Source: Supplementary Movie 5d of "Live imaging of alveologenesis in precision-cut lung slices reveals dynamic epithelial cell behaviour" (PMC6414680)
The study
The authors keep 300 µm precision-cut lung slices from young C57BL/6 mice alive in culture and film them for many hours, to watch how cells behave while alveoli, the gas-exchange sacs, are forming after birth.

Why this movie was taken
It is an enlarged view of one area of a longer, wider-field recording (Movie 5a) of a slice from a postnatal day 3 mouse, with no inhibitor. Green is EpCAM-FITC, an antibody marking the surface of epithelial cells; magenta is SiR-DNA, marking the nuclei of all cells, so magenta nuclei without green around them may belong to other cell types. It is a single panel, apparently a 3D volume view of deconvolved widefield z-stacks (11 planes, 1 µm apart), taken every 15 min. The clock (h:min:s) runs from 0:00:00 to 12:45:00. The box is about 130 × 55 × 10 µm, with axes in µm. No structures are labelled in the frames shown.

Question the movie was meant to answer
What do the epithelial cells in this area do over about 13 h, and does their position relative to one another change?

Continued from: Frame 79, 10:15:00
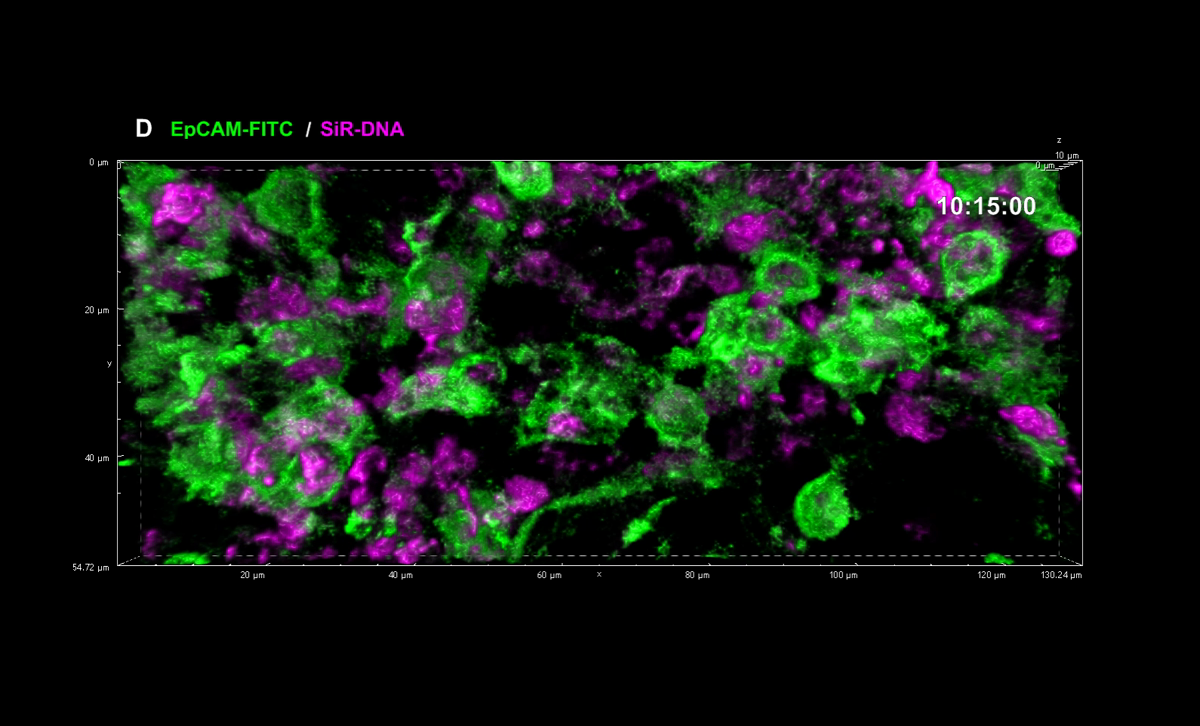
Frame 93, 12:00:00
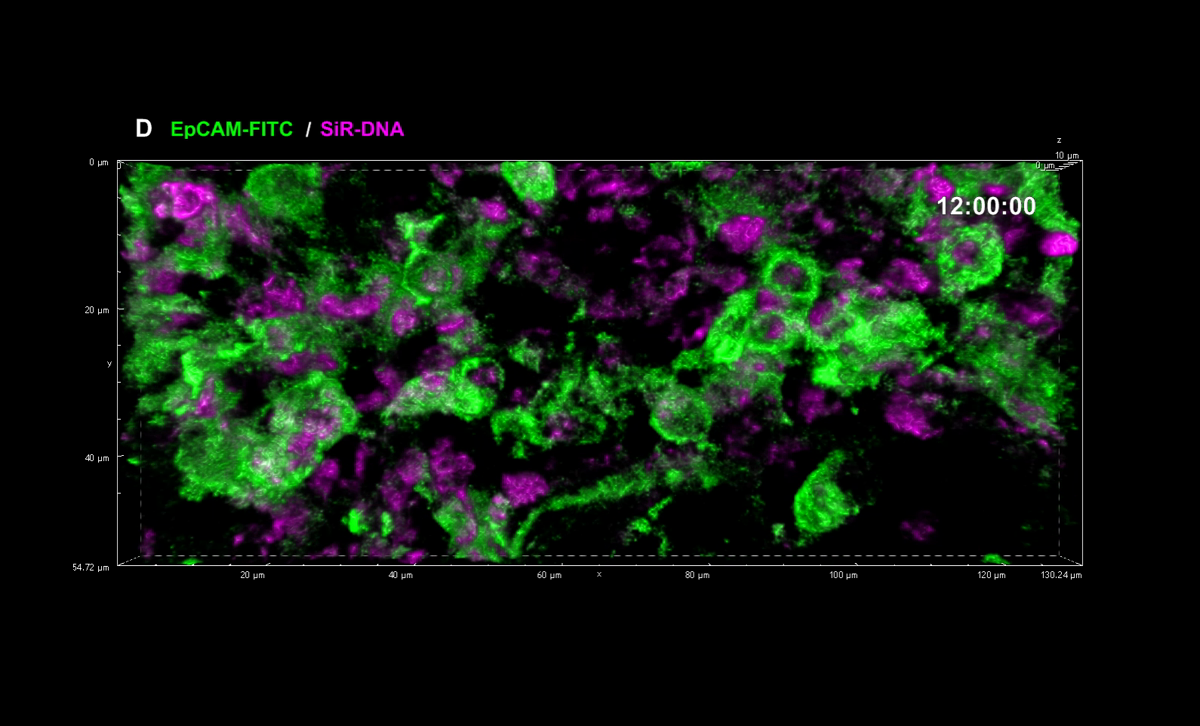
The epithelium is still gathering into compact groups, most clearly at lower left, where the outline around several nuclei at 10:15 joins the cells above it. Their separate borders blur by 10:45, and from 11:00 one smooth, bulging EpCAM-rich edge encloses several nuclei, while the group's EpCAM-covered area shrinks slightly. Stronger cell-cell adhesion with contraction around the group's outer edge could produce this, although overlap in depth can hide borders. The cell adjoining the former sheet also rounds into a cleaner ring.

The central group's middle cell does the opposite: its nuclear signal drops by about half between 11:15 and 11:30 while other nuclei keep theirs, and at the same time its surface becomes ragged, breaking into patches and a separate curved rim by 11:45. So sudden and local a loss fits a dying cell, or its nucleus leaving the volume, better than spreading. The isolated cell tapers to a point without travelling, and neighbour order otherwise holds.

Some unrimmed nuclei remain mobile. One withdraws a narrow tail by 10:45 and separates from its neighbour by 11:45; another, beside the lower-left group, thins into a rod, consistent with cells squeezing through tissue.

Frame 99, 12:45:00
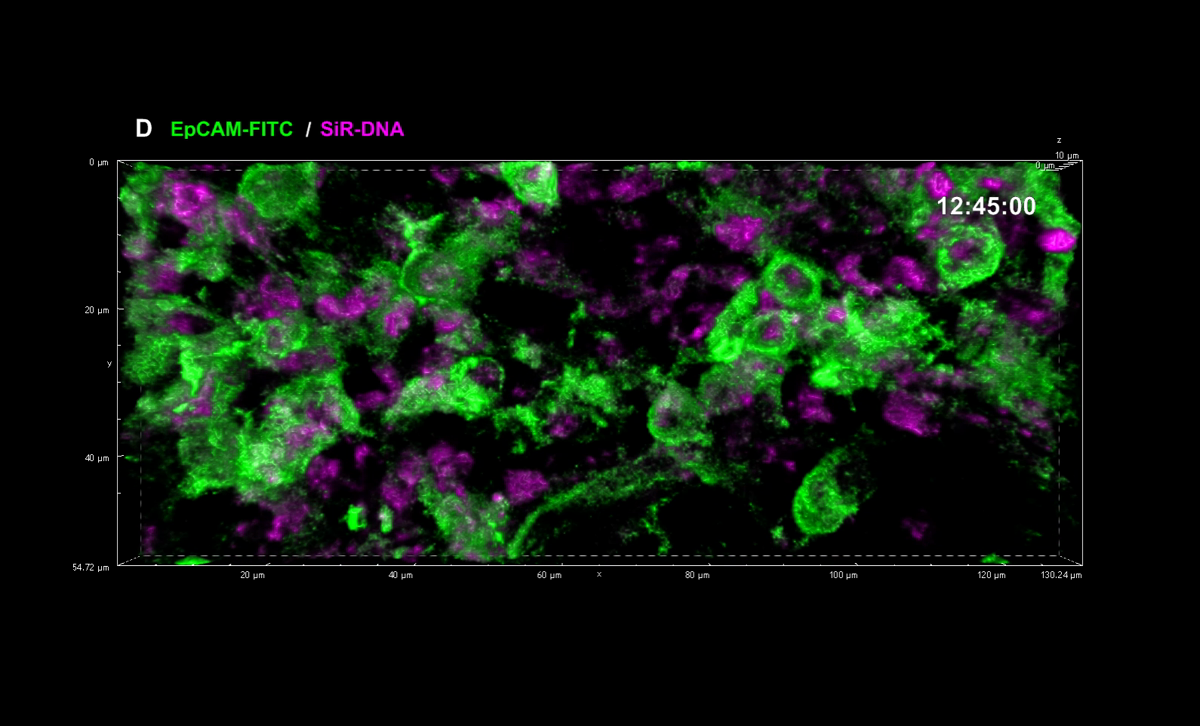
The epithelium ends the recording still gathered in two clusters, with only surface remodelling in the last 45 min. The lower-left group stays together as one mass; its smooth, bulging edge becomes more angular by 12:30 and its surface patchier by 12:45, so the even outline of 12:00 was short-lived, but no clear gap reopens between its cells. The dense mass of the former sheet keeps nearly the same area, a small bright unrimmed nucleus settles at its edge by 12:30, and the neighbouring cells show clear EpCAM rims around their nuclei. Cortical tension and adhesion are probably being redistributed within the groups, although a small depth shift may contribute.

The central group's middle cell keeps breaking up: its lower rim reduces to fragments while a separate EpCAM patch condenses above, and its nucleus stays dim. Death or departure from the volume remains likelier than spreading. The rounded cell next to it becomes indented, while the isolated cell stays put.

Across nearly 13 h most of these epithelial cells reshape within 1–2 µm of where they were first seen, but at lower left two cells move 7–9 µm, one of them leaving the central cell, and join a cluster. Some unrimmed nuclei come and go within one 15-min interval; others hardly move.

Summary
In the early postnatal lung, epithelial cells must keep lining the airspaces while rearranging to build alveoli. Here initially scattered EpCAM-positive cells gather into two clusters. At 0:00 a thin epithelial strand and separate compact cells are present. By 3:15 the strand is a sheet; from about 4:45 to 8:30 it resolves into rimmed cells and a dense mass, which remains to the end. At lower left, two cells advance from about 1:30; EpCAM-positive surface closes the space between them and a resident group at 5:00–6:00, one cell breaks its link to the central cell between 6:15 and 6:30, and a shared outline surrounds several nuclei by 10:15. Clustering like this precedes outward growth and flattening of epithelium in other lung-slice imaging, where polymerising actin marks the leading edge of extending type II cells (PMC11949025). Actomyosin tension and changing adhesion probably act here, but neither is labelled. EpCAM signal rises by about 60% until 7:30; in the same group's later protocol the antibody stays in the medium (PMC7658195), so continuing binding explains part of the change.

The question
The epithelial cells extend processes, spread, round up and cluster, and the relative positions of some change. Most sampled cells end within 1–2 µm of where they were first seen. At lower left, the nucleus of the initially rounded cell moves about 8–9 µm (1:00–8:00), and that of the cell beside the central cell about 7 µm (by 6:00), exchanging its neighbour there for the lower-left group. Bright fragments left behind stay fixed, and whole-field drift is under 1 µm, so slice drift does not explain this. Elsewhere in normal P3 slices, mean net epithelial movement over 13 h was 2.5 µm, and 12% of cells moved 5–11 µm (PMC7658195). The sheet's condensation into a cluster owes more to shape change, and movement through depth remains unresolved.

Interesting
1. A cell drags a thinning tail for hours, releases it within 15 min and rounds up in a new group (6:15–6:45). This suggests crawling with limiting rear adhesion. Confidence is moderate. Labelled actin and E-cadherin, with and without myosin inhibition, would test it.

2. A process along the airspace border is visible along nearly its whole length of about 30 µm by 0:45 and then brightens without tip growth. In the wider recording it continues as the wall of an open space. It is probably wall-lining epithelium, perhaps type I, gradually stained. A genetic membrane reporter would exclude antibody effects.

3. A central cell's nuclear signal halves between 11:15 and 11:30 as its EpCAM surface breaks into patches. Death or exit from the volume would fit; confidence is low. A live caspase reporter and deeper stacks would separate them.

4. Some unrimmed nuclei form rings or appear and vanish within 15–30 min, suggesting myeloid cells. Confidence is moderate for motility, low for type. CD45 or Ly6G labelling with faster imaging would test whether they influence clustering.

